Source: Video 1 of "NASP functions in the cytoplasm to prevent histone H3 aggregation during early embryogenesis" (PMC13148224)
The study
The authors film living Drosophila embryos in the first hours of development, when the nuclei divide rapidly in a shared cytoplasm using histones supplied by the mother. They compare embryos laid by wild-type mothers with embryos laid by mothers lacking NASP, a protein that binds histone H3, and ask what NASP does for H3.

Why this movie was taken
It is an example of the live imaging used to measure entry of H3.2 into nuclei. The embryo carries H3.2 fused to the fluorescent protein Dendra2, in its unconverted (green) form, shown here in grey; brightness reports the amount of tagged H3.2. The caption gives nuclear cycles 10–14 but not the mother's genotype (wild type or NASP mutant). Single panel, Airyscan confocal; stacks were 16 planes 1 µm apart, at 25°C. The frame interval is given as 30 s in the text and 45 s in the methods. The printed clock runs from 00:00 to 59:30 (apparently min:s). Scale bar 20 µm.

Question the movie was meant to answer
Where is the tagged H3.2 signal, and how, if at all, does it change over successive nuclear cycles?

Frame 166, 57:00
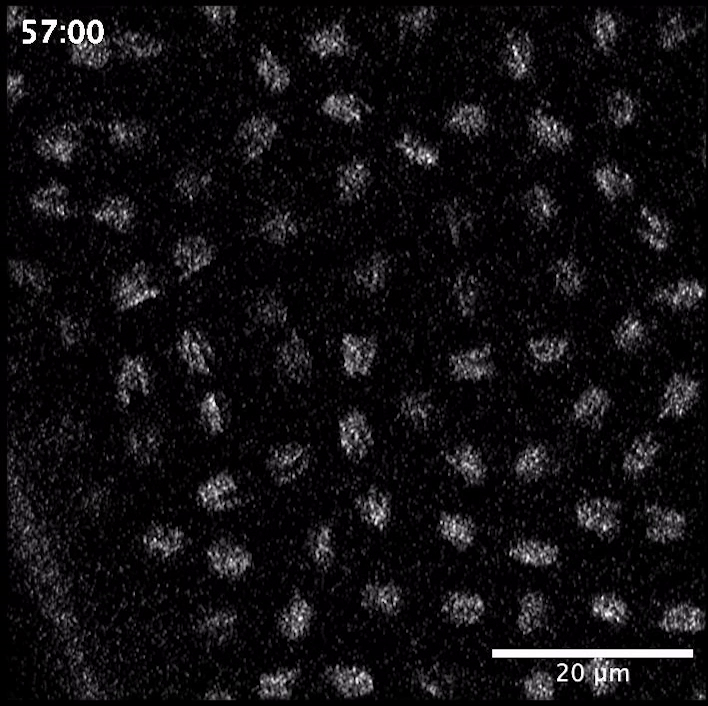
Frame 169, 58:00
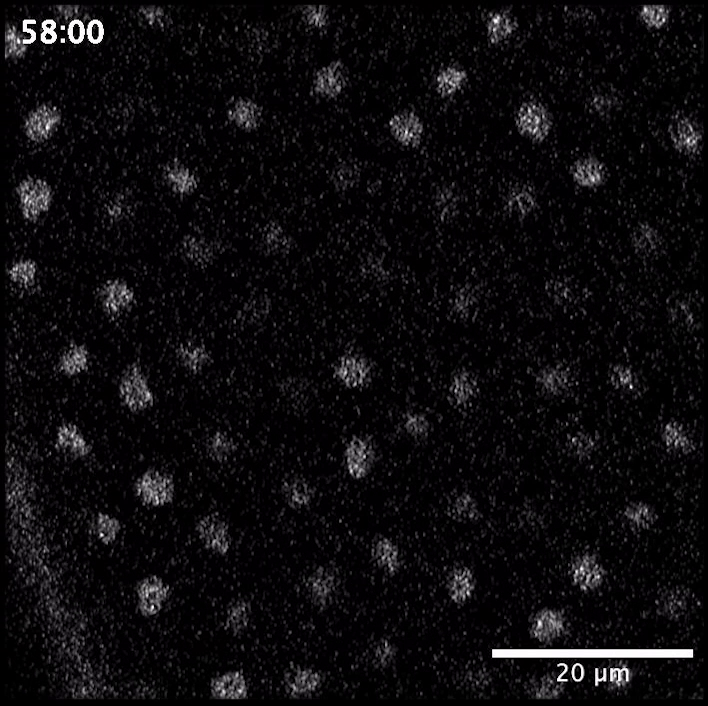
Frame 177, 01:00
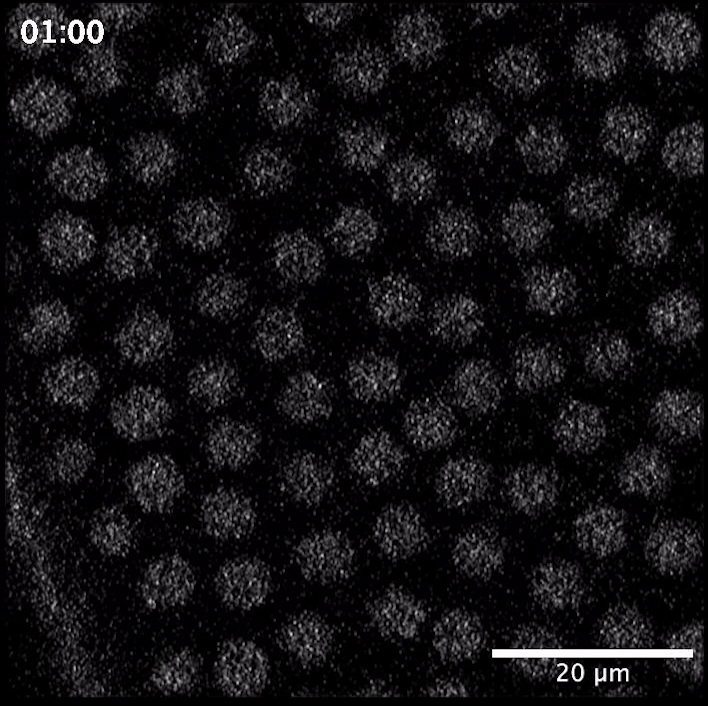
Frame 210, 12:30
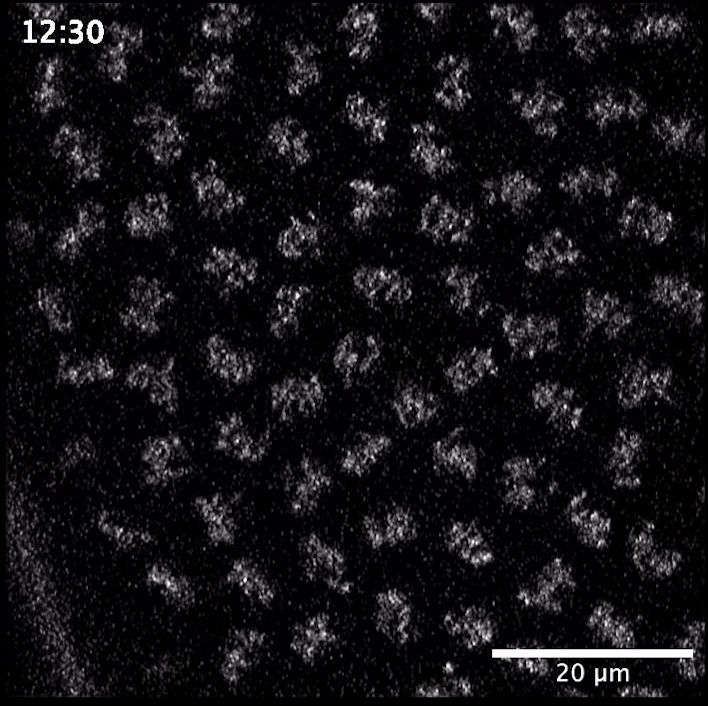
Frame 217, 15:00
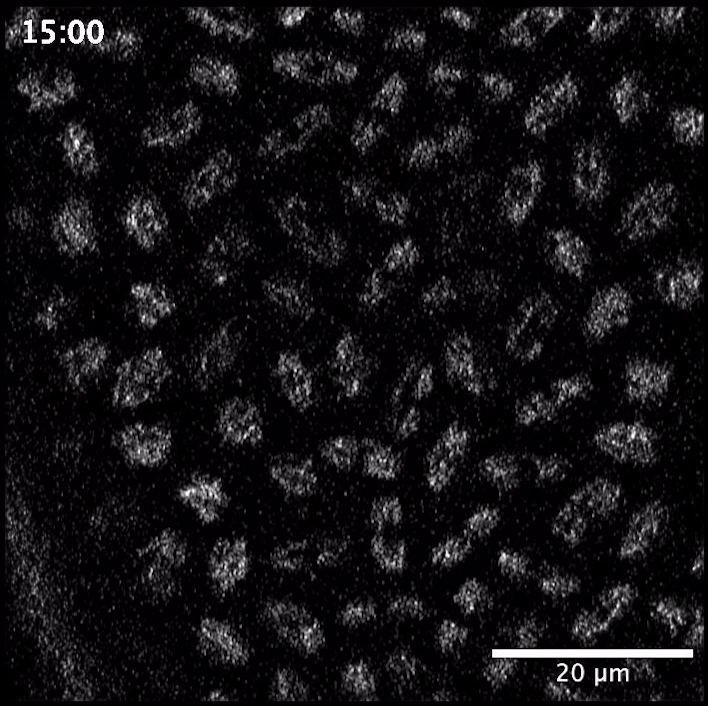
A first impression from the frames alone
After each division, daughters in the middle of the field leave the imaged layer while a ring of outer nuclei stays, then return as they swell. Seen: around 57:30-58:00, and more strongly at printed 15:30-18:00, central daughters nearly vanish while outer ones stay bright. They are back by about 01:00 and 21:30, and the later episode lasts longer. The band at the embryo's edge barely moves meanwhile, which argues against simple stage drift. Inference: on a domed embryo, losing the middle but keeping a ring means the central nuclei lie closer to the surface than the imaged layer. Small daughters may sit against the cortex, with their centres returning to the section as they swell, or as they elongate inward in cycle 14. Alternatively the cortex bulges outward briefly. Either would be a cell-cycle-linked depth movement, and it would distort single-layer measurements of H3.2 refilling.

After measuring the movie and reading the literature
Newborn fly nuclei briefly sit closer to surface
After each of the last two shared-cytoplasm divisions in this one fly embryo, the small new nuclei briefly lie nearer the surface than the imaged slice, so those in the middle of the view fade and then come back.

The tests that would settle this could not be run: there is no z-stack, no membrane marker and no second H3.2 movie, and the paper does not say which plane Video 1 shows. Video 2 cannot help, because NASP leaves the nuclei during mitosis. What follows is one embryo.

A fly embryo's last shared-cytoplasm divisions take place in one layer of nuclei under a domed surface. In Video 1 the middle of that layer fades after mitoses 12 and 13 and returns, as the first reader saw. Central contrast falls from 65-86 to 11-18 after mitosis 13 and is level with the rim again about six minutes later. Meanwhile a strip near the edge brightens, from 34 to 74. A weaker central dip follows mitosis 11; none is seen after mitosis 10. The 'ring' is really a belt on one side, with a second one early on.

Fading alone says little. Nuclei halve in diameter at division, and a simulation shows that shrinking in place would empty the middle too. The rim is the better witness. Shrinking in place should leave the outermost visible nuclei 12-13 um from the band. They lie at 5.6-9.0 um, and moved outward from metaphase in six of six strips at mitoses 12 and 13. At mitosis 11 only one of three strips agrees, so the shift is not shown there. The edge band barely creeps, which argues against focus drift. A cortex bulging inside a still eggshell is not excluded.

So the daughters most likely finish these two divisions closer to the surface. How they come back is less clear. The shallow limit wanders without a consistent direction while nuclei grow, which fits a surface side held in place but does not show it. The middle brightens all over rather than by a clean sweep, and rim and central profiles are alike in size at first. A rise of 1.5-2 um depends on an assumed curvature. The mechanism is untested.

Centre and rim end equally bright, so lasting H3.2 loss is unlikely. The paper does not report the effect in its text or in Figs 1-3, S1 or S2, and its Fig. 3A field keeps its daughters in view. Stacks were recorded, so the warning concerns reading this movie, not the published rates. The nearest paper opened describes a yo-yo of nuclei along the surface; what is left here is the depth component. It is a modest, mostly geometric finding.

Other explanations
1. Shrinkage in place. FOR: diameter halves and simulation shows this alone can empty the centre. AGAINST: simulated limit 12-13 um, observed 5.6-9.0, 6 of 6 strips outward from metaphase at M12/M13; not excluded at M11. About 10% as the whole story. 
2. Focus drift or refocus. AGAINST: band creeps 0.2-0.3 um and does not return; a 1.5-2 um shift should move it about 3-4 um (inference from the assumed dome); locked to mitotic exit. About 4%. 
3. Whole cortex bulges outward. AGAINST: the band does not widen. If the band is eggshell this is not excluded. About 10%. 
4. Real H3.2 loss in central daughters. FOR: at 220-223 central nuclei are dimmer at nearly equal profile size, though axial blur gives the same. AGAINST: rim brightens at once; centre and rim end level at 237. About 3%. 
5. Lateral yo-yo sliding. AGAINST: sliding along a shell at fixed depth does not move the visible zone. It may occur too. About 3%. 
6. Bleaching, saturation, repeats. AGAINST: recovers within minutes; hardly any saturated pixels; repeats removed. 
7. Display is a partial projection, not one slice. Not tested; would change depths, not direction.

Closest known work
Nearest opened: PMC8641897 (keyword passages), light-sheet nuclear arrays NC11-14. Same: collective, reversible movement after metaphase/anaphase ('yo-yo'). Differs: motion is along the surface and its model holds nuclei on a spheroid surface of fixed depth. Left as new here: a movement in depth at mitotic exit, at two divisions in one embryo. The yo-yo paper itself (Lv 2020) was not available to open. 
PMC3813724 (keyword): in-plane displacement wavefronts; no depth in passages read. 
PMC4359736 (keyword): furrows deepen to metaphase and shorten in telophase as actin returns to caps above nuclei; a possible surface-side anchor; no nuclear depth found. 
PMC5374399 (keyword): 3D nuclear tracking, depth only as a filter. 
PMC12678481 (keyword): H3-Dendra2 with 3D segmentation and sum projection, which avoids the section effect. 
PMC10058107 (keyword): earlier NASP paper, no relevant imaging. 
Foe and Alberts 1983 recalled only.

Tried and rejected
Withdrawn: the earlier claim that the outward shift occurs at three divisions; by strip it holds at M12 and M13 only. The upper half-field of a check is partly cut off where the band leaves the image, so its front positions are replaced by; a first strip test failed for the same reason. Deep-side fronts unreliable. First band fit used too short a window, redone in a check. Video 2 failed as a control. Metachrony: central and rim nuclei reach anaphase together. Ten literature searches found no depth measurement in open text.

